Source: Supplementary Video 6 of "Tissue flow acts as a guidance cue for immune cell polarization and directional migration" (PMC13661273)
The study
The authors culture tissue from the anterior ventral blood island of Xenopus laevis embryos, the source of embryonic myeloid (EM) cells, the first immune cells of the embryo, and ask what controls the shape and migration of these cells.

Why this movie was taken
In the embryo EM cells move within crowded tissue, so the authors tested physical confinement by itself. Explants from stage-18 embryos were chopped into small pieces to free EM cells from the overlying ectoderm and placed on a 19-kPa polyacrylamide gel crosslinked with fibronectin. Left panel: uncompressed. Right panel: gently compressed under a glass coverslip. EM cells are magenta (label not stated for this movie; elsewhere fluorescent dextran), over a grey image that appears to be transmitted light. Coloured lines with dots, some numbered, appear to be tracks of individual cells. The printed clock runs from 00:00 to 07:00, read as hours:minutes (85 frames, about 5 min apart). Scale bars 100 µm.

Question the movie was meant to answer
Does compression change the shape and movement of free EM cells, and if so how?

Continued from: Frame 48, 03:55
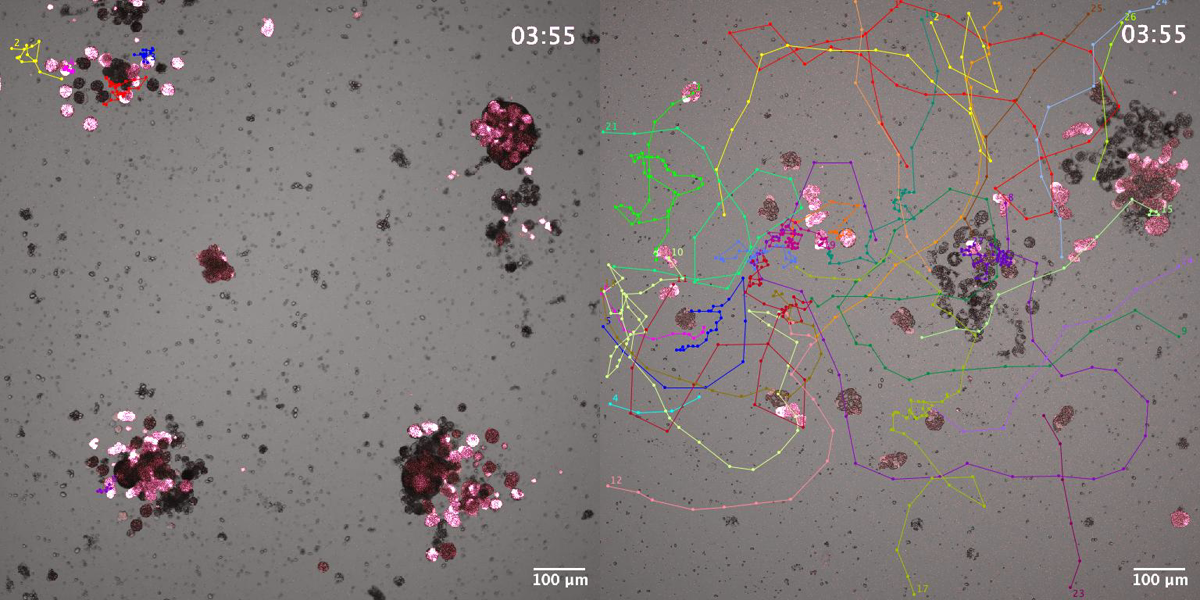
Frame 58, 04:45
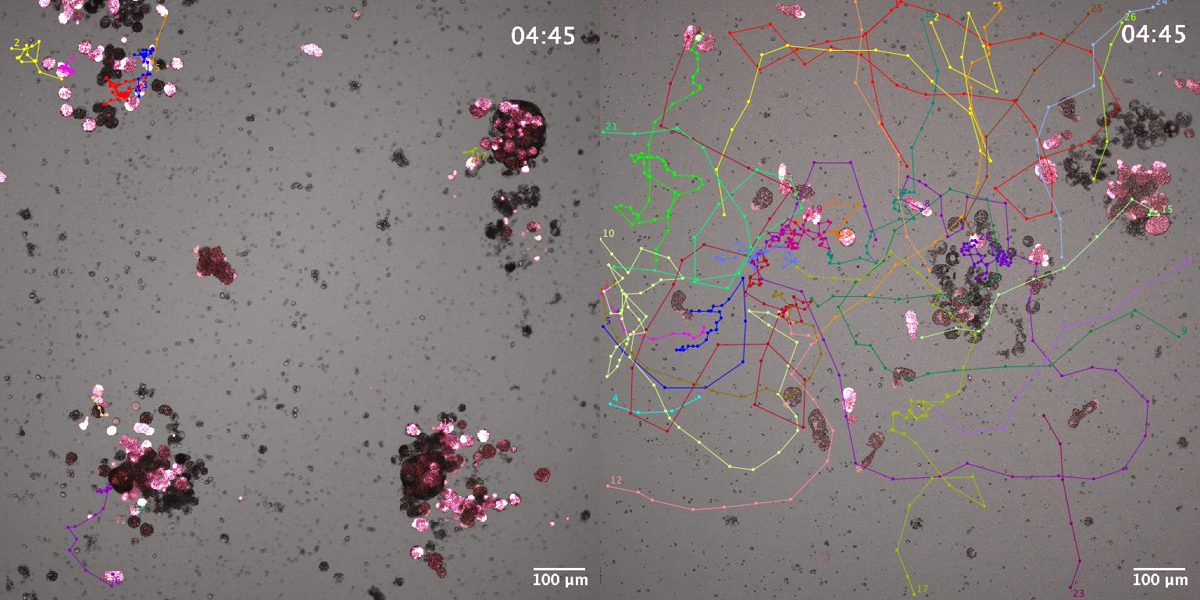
Cell 11 makes one of the fastest sustained runs among the compressed EM cells. It turns sharply beside two neighbours at about 04:20 and then covers roughly 450 µm in 25 minutes, about 18 µm per minute, cap leading for much of the way, so confinement still supports full-speed migration after more than four hours. Other pale cells run at about 10–13 µm per minute. Two meet yolky cells near 04:35, and both are moving away by 04:45, one on a new heading. Cell 8 crosses the dark cluster, then slows and bends back though still elongated, so length alone does not set speed.

Uncompressed EM cells show their most sustained migration so far. One leaves the lower clump nearer the edge of the field, pauses at about 04:10–04:20, then continues, covering roughly 250 µm of path in 50 minutes (about 5 µm per minute, near 10 in its fastest stretch). A free cell creeps about 100 µm and lengthens, so uncompressed cells can polarise, and confinement probably helps them do so more often and faster. Most others remain round and near their clumps.

Yolky cells keep stretching and recoiling. One inches about 80 µm into the dark cluster, so some cycles yield net movement, perhaps when the leading end holds while the rear retracts.

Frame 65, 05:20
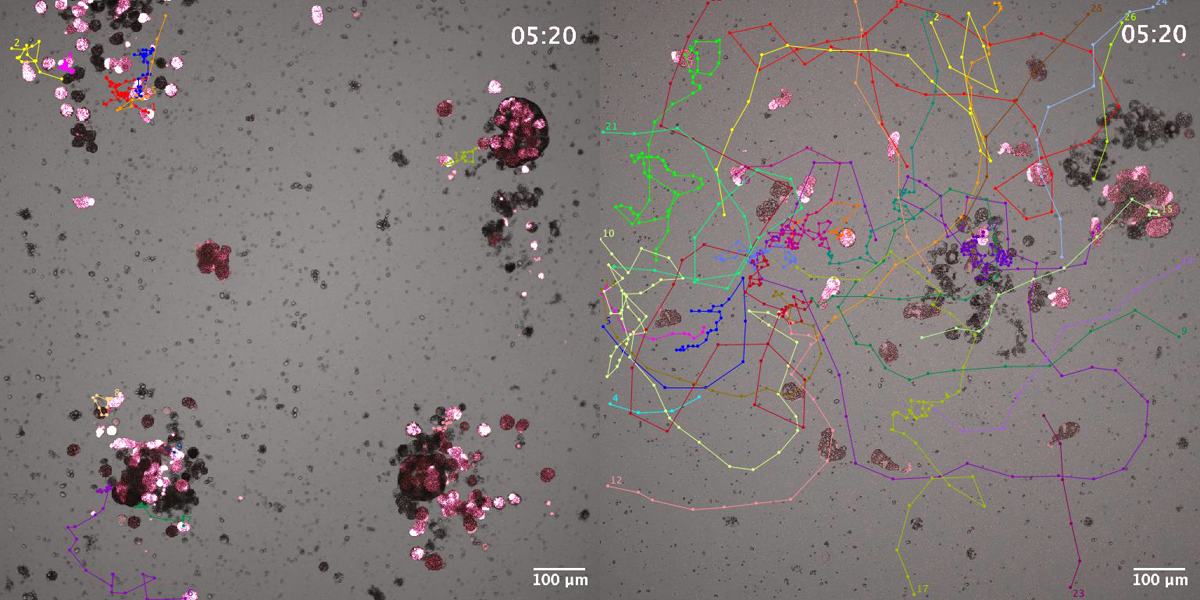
An uncompressed EM cell now reaches the pace of the compressed runs. It enters at the edge of the field near 05:10 and, lengthened, covers about 130 µm in 10 minutes (roughly 13 µm per minute). Confinement is therefore not needed for the fast state and probably makes it more frequent. The long-travelling cell from the lower clump also continues, and a few cells detach from other clumps, but most remain round nearby.

Compressed cell 19 had gained little ground for almost five hours: it jittered within its group, stepped about 80 µm to touch round cell 18 by 03:30, and drifted back. At about 04:55 it breaks away, elongated with a cap in front, and runs roughly 240 µm in 15 minutes, arching past a neighbour on the way. One front has probably become dominant. Cell 18 itself stays round and still, so neighbours in the same setting can be in opposite states.

Cell 8 crosses the dark cluster, meets another pale cell near 05:10 and has separated by 05:15, so neither crowding nor contact ends its run. A third pale cell travels about 350 µm beside the cluster. Yolky cells keep stretching and recoiling with little gain.

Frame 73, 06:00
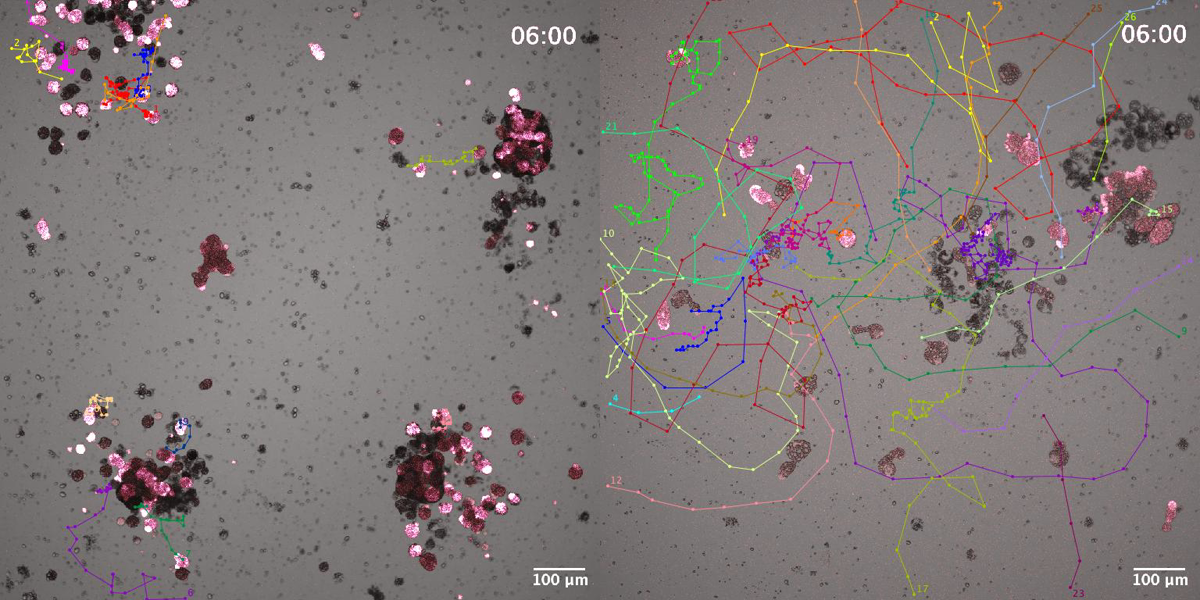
Uncompressed EM cells now polarise more often, but their runs are brief. The free cell lengthens and takes a winding path of about 220 µm in 40 minutes, more than half of it between 05:35 and 05:45 (about 12 µm per minute), close to compressed speeds. Cell 9 comes off the top of its clump, settles about 50 µm away by 05:45 and then stalls, and the tracked cell beside the round clump steps outward about 80 µm. The smallest clump goes further than its earlier lobing: it opens into a cross, then a long branched form. Its cells are probably pulling outward against adhesions that still hold them together.

Compressed runs now start and stop at contacts. One pale cell meets cell 19 at about 05:30, parts from it by 05:40 and covers roughly 260 µm in 20 minutes. Cell 8, after hours of running, reaches the labelled clump by 05:30 and then only jitters beside it. A third cell enters the field at 05:30, long, with a bright cap in front and a narrow tail; it meets a rounder pale cell at 05:40, bends away and goes on, about 250 µm in 30 minutes (8 µm per minute). Elongation with a single front thus persists at half the earlier speeds. Cell 18 stays round in place, and yolky cells still reshape with little net travel.

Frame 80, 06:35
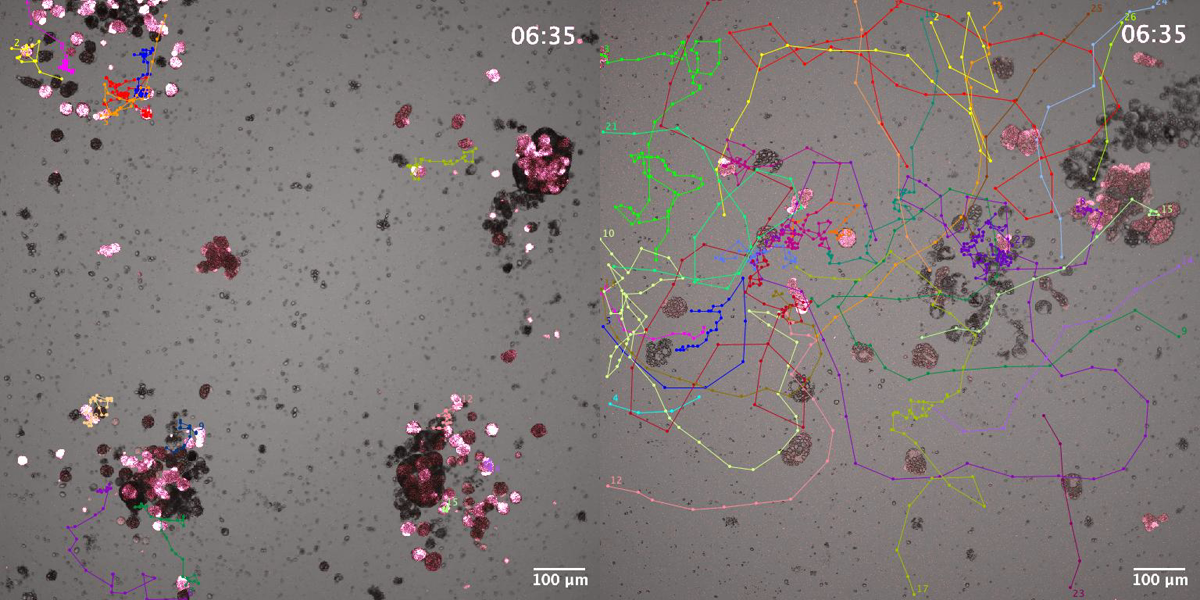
Compressed EM cells are now split between running, stalling and failing. One pale cell swings its cap from one side of its body to the other between 06:05 and 06:15, so it probably re-aims its front, brushes past a yolky cell and then slows, covering roughly 300 µm in 35 minutes. Cell 19, a recent runner, gains only about 50 µm, while another pale cell joins the large labelled clump.

The pale cell that had run by 06:00 rounds up by 06:10, and its cap shifts around its edge without moving it. Between 06:20 and 06:25 a dark, coarse, granular body takes its place and stays there, while the yolky cell beside it remains separate. Its membrane has probably ruptured, releasing the label and leaving yolk. By 06:35 two yolky cells elsewhere also turn into coarse, motionless bodies, so failure is not limited to one cell type. Prolonged compression is a likely cause, though handling or phototoxicity could contribute.

Uncompressed movement stays slower: the free cell shifts about 130 µm net, and a cell leaves the top of the round clump but stays round nearby. A weakly labelled cell stretches into a long spindle by 06:20 and recoils by 06:40 with little travel, so this stretch-and-recoil cycle does not require compression. The smallest clump withdraws its long branches, so that extension was also reversible.

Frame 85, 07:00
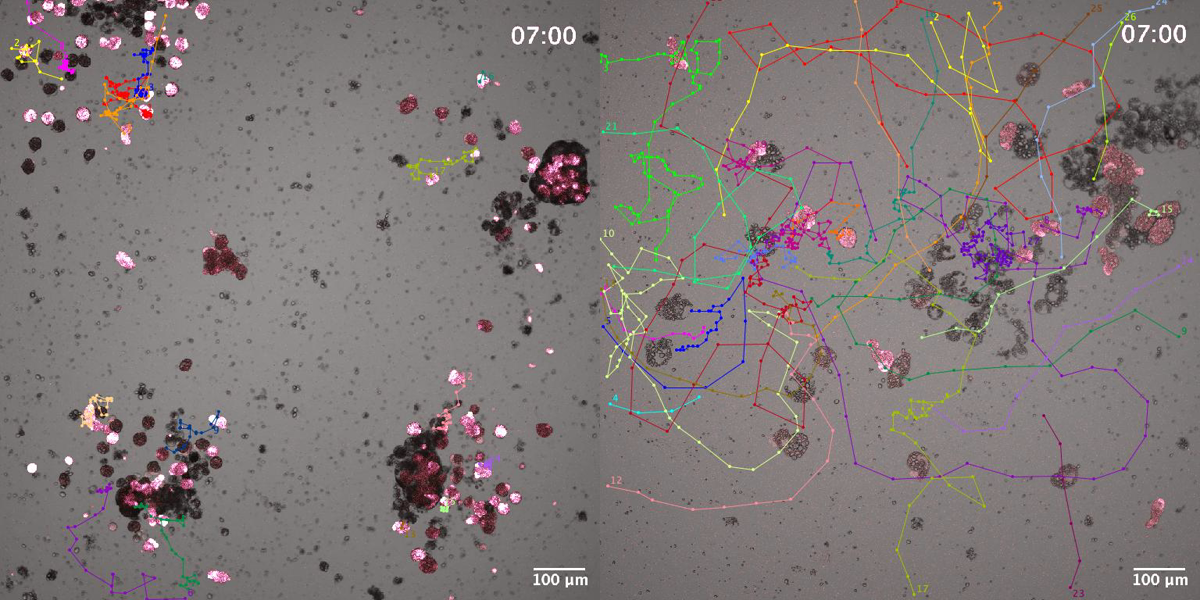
Over the last 25 minutes, the two EM populations keep their contrast, but the compressed one is slowing and losing cells. The pale cell that re-aimed its front near 06:10 covers roughly 200 µm more, about 8 µm per minute, until it lies against a yolky cell. Another enters at the edge of the field and slows to about 6 µm per minute. The large labelled clump stretches toward the dark cells beside it, and pale cells, cell 8 among them, come apart from it, so joining it was not permanent. Cell 18, mobile only in its first half hour, remains round.

Rupture becomes clearer. Of two pale cells lying side by side, one turns into a coarse, unlabelled body by 06:45, some label still draining from it, while its partner stays labelled. A yolky cell does the same by 07:00. Loss from single cells beside intact neighbours argues for membrane failure over fading of the label.

The lower uncompressed clump nearer the edge now sheds several cells, but most round up nearby. Cell 9 steps outward, then partly returns, and the free cell lengthens and turns with little net gain.

By the end, compressed tracks are mostly long and winding, and uncompressed ones mostly short. Confinement therefore seems to favour elongation, a dominant front and fast, poorly directed migration without being strictly required. Whether blebs or lamellipodia drive it needs actin and myosin imaging.

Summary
Embryonic myeloid (EM) cells are yolk-laden early immune cells that move when one front dominates. Under the coverslip, many were already single and oval or irregular at 00:00. By 00:15 several ran at about 10–17 µm per minute, usually with a smooth, yolk-poor cap leading. Their paths curved, looped and reversed, and cells switched both ways between stalls and runs: cell 5 started from about 02:00, cell 16 by 03:00 and cell 19 at about 04:55, whereas cell 18 ran early, rounded up by 00:35 and never restarted. Cell 11 still reached 18 µm per minute at 04:20–04:45. Contact variously turned, paused, retained or failed to stop cells. A few heavily yolked cells ran as fast as pale ones in the first two hours; later most stretched and recoiled with little travel.

Uncompressed EM cells stayed mostly round in or near compact clumps. One clump began loosening at about 01:20, and other clumps later shed cells, while the round clump moved as one body. Sustained movement was rare: about 5 µm per minute by 04:45, with brief faster runs near 05:10 and 05:40. From about 06:20 to 07:00 some compressed cells still moved, but more slowly, and several became coarse, unlabelled, motionless bodies.

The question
Compressed EM cells elongate, form a dominant front more often and migrate faster, farther and earlier, with little lasting direction. The movie answers clearly that the two conditions differ in shape and movement, best seen at 01:15 and 03:00, but only partly how compression acts. Uncompressed cells at 05:20 and 05:35–05:45 show that compression is not strictly required for fast movement. The compressed cells also began more dispersed, so escape from neighbours could contribute, although free uncompressed cells mostly stayed round. In zebrafish progenitors, confinement raises cortical myosin and triggers a reversible switch to fast stable-bleb cells, about 17 µm per minute on fibronectin (PMC4328143); the speeds here are similar, but that does not identify the mechanism. This is one field per condition, without labelled actin, myosin or adhesions, so blebs, lamellipodia and the way cells sense compression remain unresolved.

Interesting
First, compressed EM cells can stall for hours, shifting their cap, then run (cell 16 by 03:00, cell 17 by 03:20), or run and then stop for good (cell 18 by 00:35). This could be a bistable polarity system in which one front eventually wins or is lost. I am confident of the switching, less so of the cause. Imaging actin and myosin while graded myosin or Rac inhibitors are applied would test it.

Second, heavily yolked cells mostly stretch and recoil (03:55), yet some covered about 195 µm by 00:15, 250 µm between 00:35 and 00:50, and 200 µm by 01:50. Yolk content alone therefore cannot explain the slow ones; they may be another cell type, or lose a stable front with time. An uncompressed cell also stretched and recoiled at 06:10–06:40. I am moderately sure of the pattern. Lineage markers and yolk measurements, tracked against speed, would separate these ideas.

Third, pale and yolky cells turned into coarse, unlabelled bodies, the pale ones at 06:20–06:25 and 06:40–06:45, the second beside a partner that kept its label. I am fairly confident that these cells ruptured, less so that compression is the cause, since light exposure or handling could contribute. A membrane-integrity dye with graded or released compression, and an equally illuminated uncompressed control, would test this.

